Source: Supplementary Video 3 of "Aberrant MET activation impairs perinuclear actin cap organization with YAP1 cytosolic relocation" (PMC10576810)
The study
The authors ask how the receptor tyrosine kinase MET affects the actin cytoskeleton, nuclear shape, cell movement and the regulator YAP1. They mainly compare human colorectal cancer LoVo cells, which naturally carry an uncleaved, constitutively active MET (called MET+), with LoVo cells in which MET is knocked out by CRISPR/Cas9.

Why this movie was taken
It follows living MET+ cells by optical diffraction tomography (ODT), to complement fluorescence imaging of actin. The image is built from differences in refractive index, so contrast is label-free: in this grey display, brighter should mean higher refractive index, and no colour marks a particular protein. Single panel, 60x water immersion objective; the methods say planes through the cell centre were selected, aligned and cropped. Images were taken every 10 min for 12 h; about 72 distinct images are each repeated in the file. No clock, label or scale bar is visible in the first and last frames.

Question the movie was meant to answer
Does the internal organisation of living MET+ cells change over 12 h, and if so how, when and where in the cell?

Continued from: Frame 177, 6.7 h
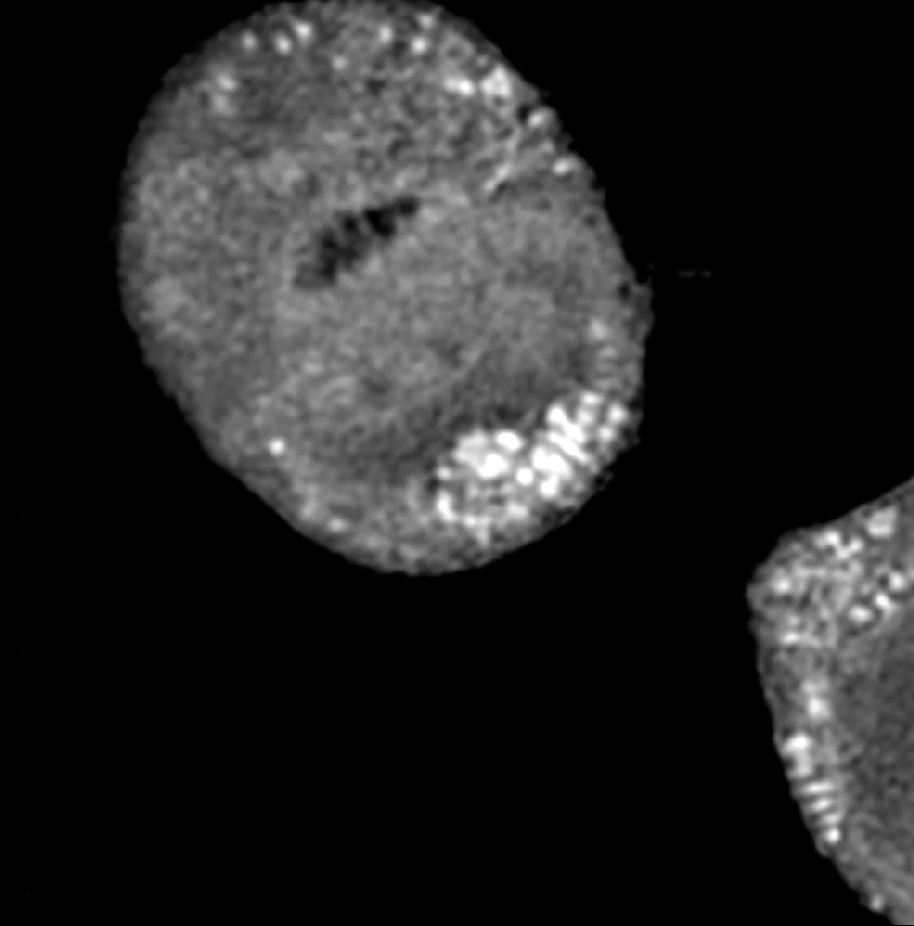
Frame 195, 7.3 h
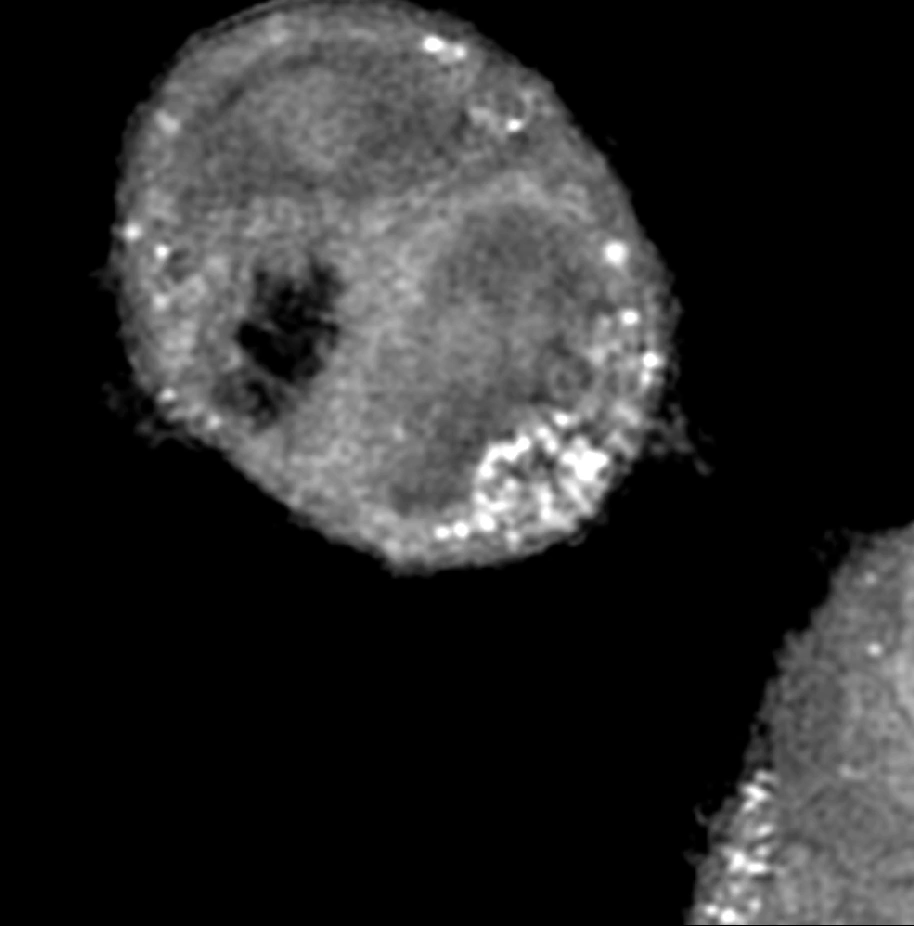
The doublet's shared cavity opens up while the doublet itself barely turns. It stays a narrow slit until 7.0 h, becomes much broader by 7.2 h, and is still wide at 7.3 h, though less regular and closer to one flank without visibly opening there. Its very low density fits a fluid-filled early lumen, perhaps expanding as ions and water enter. However, the partner's granule rim thins and its nucleus and large nucleolus appear by 7.3 h, so the section has also shifted and true swelling is not proven. The ragged interior could be surface folds or microvilli.

The first cell keeps its granule cap opposite the cavity, and its nucleus still curves around that pocket at 7.2 h, supporting lasting polarity and indentation.

The neighbour comes close at 6.9 h, then its edge withdraws by 7.0 h. At 7.2 h a faint strand spans most of the gap between it and the doublet, probably a retraction fibre or filopodium, and is gone by 7.3 h. A dense internal seam at 6.9 h suggests this neighbour may itself be more than one cell.

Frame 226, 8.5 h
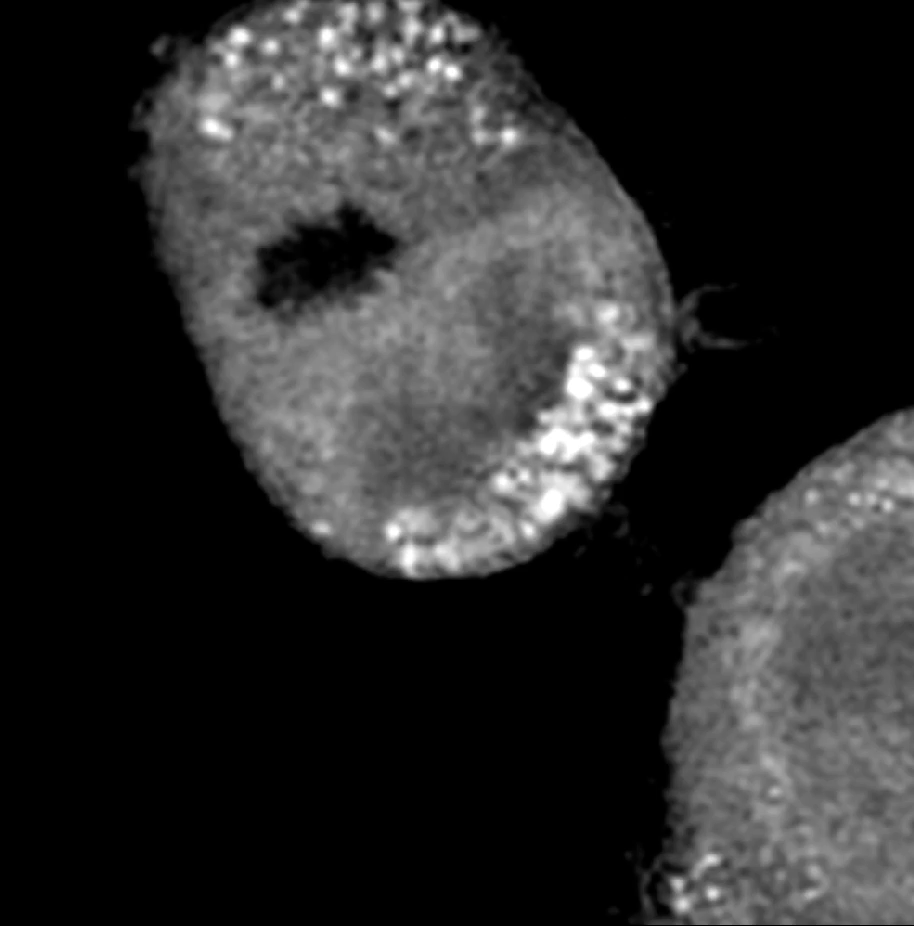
The doublet's shared cavity swells and then loses what it gained. It narrows to about 3% of the doublet's section at 7.5-7.7 h, widens by 7.9 h, becomes broad, rounded and nearly clear inside at nearly 10% by 8.0-8.2 h, then shrinks to about 4% by 8.5 h, close to its 7.3 h size. Section depth explains part of this swing: at 8.0 h the nuclei are full and the granule rims thin, while at 8.5 h granules are abundant in both cells. It does not explain all of it, because at 8.2 h granules are again plentiful yet the cavity stays wide, and at 8.0 h it is about twice as large as in the similar nuclear section at 7.3 h. Ions and water entering a sealed early lumen could fill it, and leakage or contraction of the surrounding cortex could empty it, although no opening to the outside is visible.

The first cell keeps its granules facing away from the cavity, as a cap or a rim. It sends out a thin filopodium or retraction fibre toward the neighbour at 8.1 h, absent by 8.3 h, and fine curved protrusions by 8.5 h. The neighbour recedes at 7.5 h, then comes back closer, showing a large nucleus.

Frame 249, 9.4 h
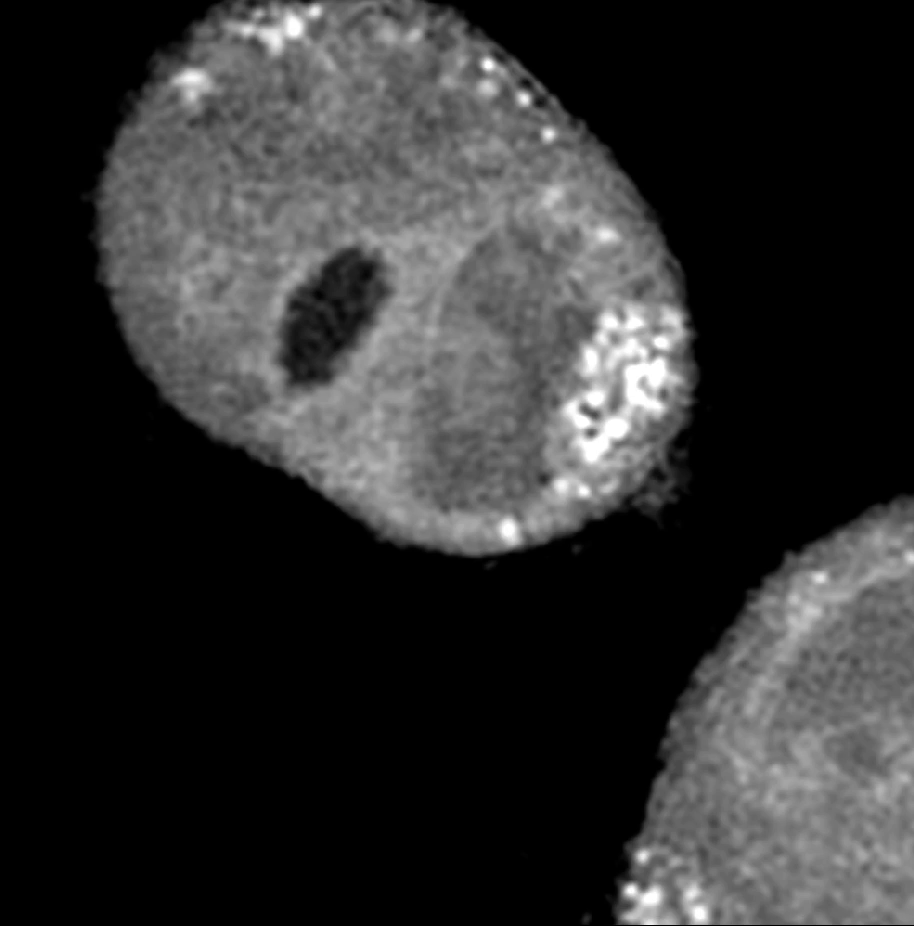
The doublet's cavity contracts and takes on a clearer lumen-like form: it is ragged and slit-like, tapering along the seam toward one flank at 8.9-9.1 h, then becomes a smooth oval with a denser rim by 9.2 h and stays smooth at 9.4 h. At 9.2 h its section is only about a quarter of its 8.2 h size, the smallest since about 7.0 h, so swelling under fluid pressure is an unlikely reason for the smooth wall. Tightening of an actin-rich cortex beneath a shared apical membrane fits better, although actin is not identified. The partner's granules thin to an edge rim, so a depth shift may also sharpen the wall.

Cavity and granule cap turn together by less than an eighth of a turn, so the layout is carried with the doublet. The first cell's granules condense from a broad crescent into a compact patch by 9.2-9.4 h, with the nucleus concave beside them; clustering or a changed section could explain this.

The neighbour shows a granule-rich lobe that becomes prominent by 8.9-9.1 h, with fine lines along its edge that may be actin bundles or membrane folds. The lobe has largely gone by 9.2 h, through retraction, turning or loss from the plane.

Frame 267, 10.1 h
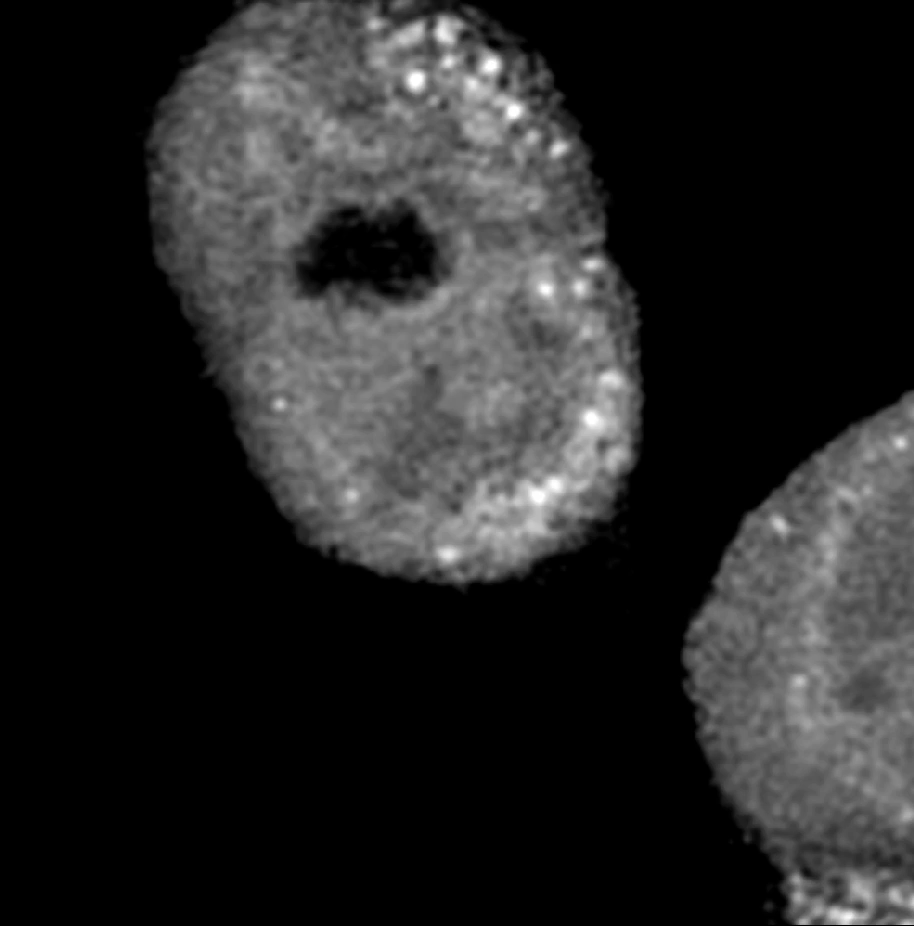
The doublet's cavity broadens while staying sealed in this plane, so it persists as an early lumen, but its smooth wall does not last. It is still a narrow oval at 9.6 h, turns irregular by 9.7 h, is widest at 10.0 h and about a fifth smaller by 10.1 h. Fluid entry could widen it, and apical folds or microvilli could roughen its wall; a shifting section could do both. As it widens, the dense rim fades, so the earlier smooth-walled form was no stable step in maturation.

The doublet turns by up to about an eighth of a turn, carrying cavity and granules with it, and its junction shows as a flank notch by 10.1 h.

The first cell's granules alternate between patch and crescent within 10-20 min, favouring depth changes over the clustering suggested earlier. Its nucleus looks convex beside the thin crescent at 9.6 h but concave beside thicker granule masses, suggesting a local indentation.

The neighbour's granule-rich lobe returns by 10.0 h beyond a low-density seam, so it may be a separate cell.

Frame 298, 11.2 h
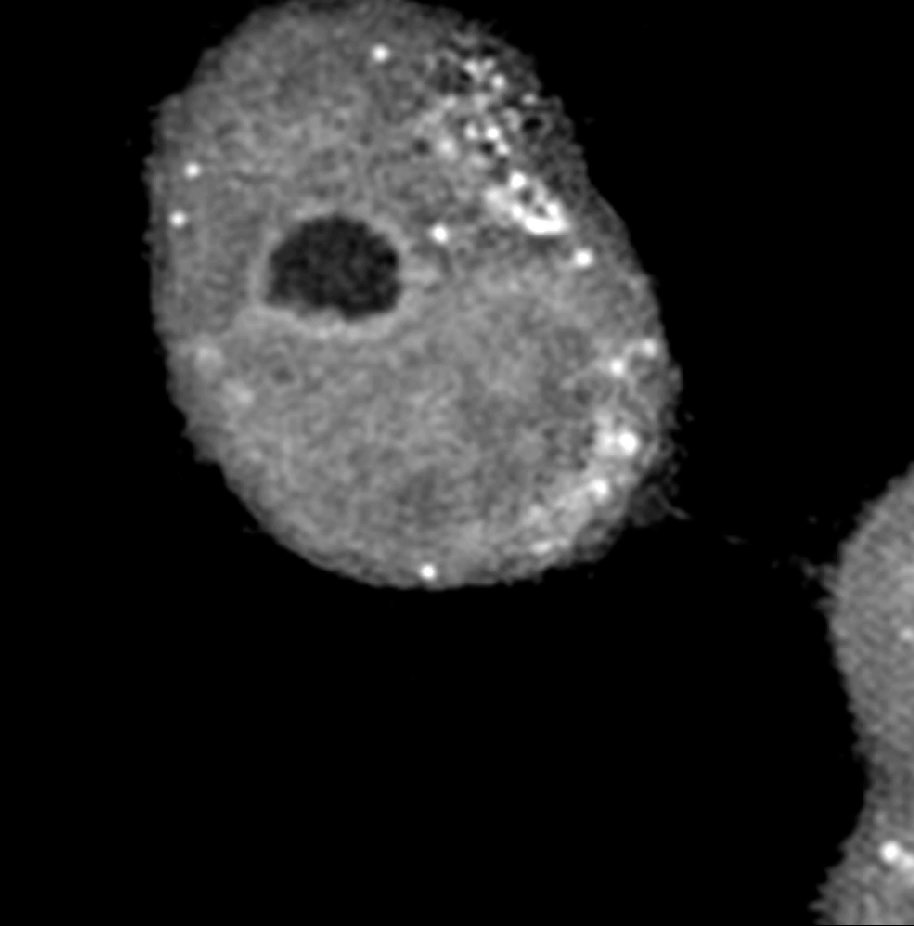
The doublet's cavity shrinks into a smooth, dense-rimmed form and keeps it from 10.9 to 11.2 h, so this lumen-like form recurs rather than being a one-off. It starts irregular and narrow at 10.3 h, reopens by 10.4-10.7 h, then loses about a third of its section by 11.2 h although the doublet's own section hardly changes. As at 9.2 h, the dense rim comes with a smaller cavity, which suggests a contracting, perhaps actin-rich, apical cortex rather than rising fluid pressure; a shifted section remains possible. Its interior looks slightly denser at 11.2 h, through secreted material or overlying cytoplasm blurred into the plane.

The doublet broadens and its flank notch nearly disappears. The cell farther from the neighbour shows a compact granule cap at 10.7 h, then a looser cluster studded with low-density spots by 11.1-11.2 h; these could be vesicles or reconstruction halos around dense granules. Its partner's granules go from a patch at 10.7 h to a rim, with both cells still carrying them away from the cavity.

The neighbour approaches again by 10.9-11.1 h, then withdraws sharply by 11.2 h, leaving a faint, broken strand between small protrusions on both sides. That timing favours a retraction fibre.

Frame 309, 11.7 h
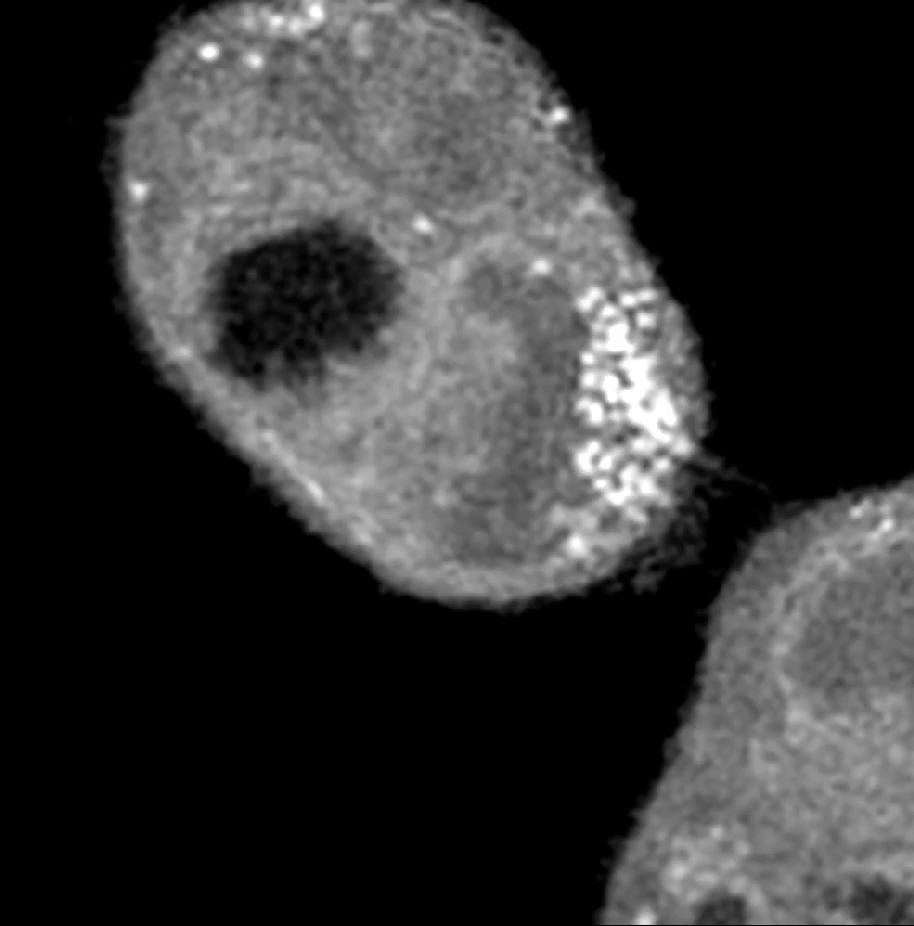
The doublet's cavity enlarges again, doubling its section mostly by 11.5 h, and loses its smooth, dense-rimmed wall, becoming scalloped and then rounder with a blurred edge toward the cell nearer the neighbour by 11.7 h. Fluid entry with apical folds or microvilli could explain this. Some earlier widening accompanied thinning granule rims, but here that nearer cell's granules thicken, so a uniform depth shift explains it less well. The other cell's granules shrink to a few at its edge, however, so the doublet may have tilted.

The nearer cell packs its granules into a dense patch facing away from the cavity, against a nucleus whose facing side looks flattened, consistent with local crowding. The doublet lengthens by about a tenth without narrowing, so its section grows along with the cavity.

The neighbour shows a clear seam at 11.5 h, supporting more than one cell there. By 11.7 h it has advanced, showing a large nucleus, while fine fibres from the doublet, probably filopodia or retraction fibres, nearly bridge the gap.

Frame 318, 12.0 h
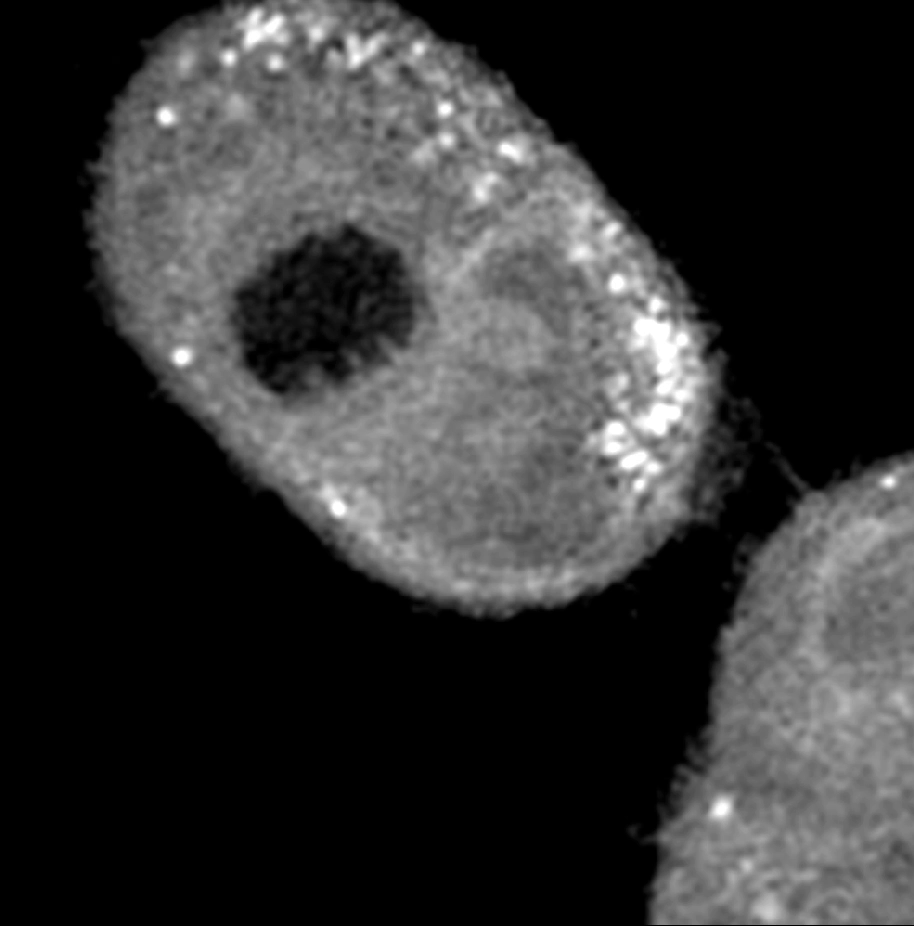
The doublet ends the movie with its cavity still open and sealed in this plane. The cavity shrinks slightly at 11.8 h, then regains much of its size by 12.0 h as a rounder space with a sharper edge toward the nearer cell. This fits a fluid-filled early lumen, but net filling over this interval is not shown.

The granules change reciprocally: the nearer cell's patch loosens and thins to a crescent, while the farther cell's granules spread from a few at the edge to a band along its outer pole and flank. That favours the earlier suggestion of tilting over transport within each cell. The nearer cell's nucleus also looks fuller beside the thinner crescent, with a rounded, probable nucleolus, so its flattening at 11.7 h may have partly reflected the section.

The neighbour draws back at 11.8 h, exposing a seam and a curled protrusion. A fine strand from its corner persists and looks straighter by 12.0 h, probably a retraction fibre or filopodium, without clearly joining the doublet.

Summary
Two constitutively MET-active LoVo cells stay joined as a doublet and become a polarised unit, with a low-density cavity at their contact and dense granules facing away from it. Early on the doublet turns in bouts: about 60 degrees at 1.2-1.3 h, about 240 degrees one way at 2.3-3.1 h, then back the other way; after about 4.4 h it rocks by up to about 30 degrees per 10 min, and in the last two hours it barely turns. Actomyosin traction could drive this, though passive rolling remains possible. Granules form a cap in one cell by 2.0 h and face outward in both by about 5 h. A row of low-density spots appears between the nuclei by 3.0-3.1 h, aligns with the junction by 4.2 h and merges at 5.5-5.9 h. The resulting cavity rises and falls: it peaks near 10% of the doublet's section at 8.0-8.2 h, drops to about 3% by 9.2 h and ends near 8%. It is probably a fluid-filled early lumen, fed by secretion and water entry, though an intracellular vacuole is not excluded. The granule-capped cell's nucleus often looks concave beside dense organelles, suggesting local indentation. Shifts in section depth explain many of the short-term changes.

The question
Partly. Internal organisation does change: scattered granules at 0.0 h become outward-facing caps or bands (6.7, 9.4 and 12.0 h), and separate spots between the cells (3.7 h) become one cavity (6.7 h), later a broad one (12.0 h). The granule-capped cell's nucleus varies between full and concave, usually beside crowded cytoplasm. The lasting change from spots to one cavity is the most convincing; steady growth is not shown, because its 8.2 h peak is not exceeded. Very dense granules cover two to three times more of the doublet's section at 5-9 h than in the first hour, then decline somewhat, but this, granule placement and nuclear deformation are less certain because the section shifts and the doublet tilts. Actin is not identified, so actin remodelling is not shown directly. None of these changes can be attributed to MET or linked to YAP1 from this movie. The study's 8 h tomography movie of knockout cells also contains many dense granules and shows no comparable cavity at a contact, but one field per genotype cannot settle it.

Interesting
First, the doublet may build a lumen at its contact. I am moderately confident: the cavity lies along the seam and never visibly opens outside. In other epithelia, lumens start after division or on cell contact, and pressure merges them in MDCK cysts and pancreatic spheres [PMC12238380]; MDCK cells can also deliver large, microvilli-rich vacuoles to a contact [PMC13547361]. Another MET+ cell in the study's 3 h tomography movie carries a lasting vacuole of its own, so that source is plausible. Staining for ZO-1, ezrin and podocalyxin, with full 3D tomograms, would separate a lumen from a vacuole; blocking CFTR-dependent fluid secretion would test filling.

Second, the cavity's wall is smoothest and densest when the cavity is small (9.2 and 10.9-11.2 h) and blurred or scalloped when it is wide. This may reflect a contracting apical cortex that alternates with filling, but depth shifts could mimic it. LifeAct with 3D volume and myosin inhibition would test it.

Third, both cells keep granules opposite the cavity, and the nucleus of the first granule-capped cell often curves around its cap. This could reflect apical-basal polarity and organelle crowding. I am fairly confident of the placement, less so of the indentation. Lipid-droplet and lysosome dyes with a nuclear-envelope marker in 3D, plus nocodazole, would test it.

Fourth, the largest rotations end before the merged cavity appears. Stronger adhesion or polarity might stop turning, but one doublet makes this speculative. Tracking many doublets with bead-marked surroundings, with myosin inhibition and E-cadherin blocking, in MET+ and knockout cells, would separate active turning from rolling and test MET's role.

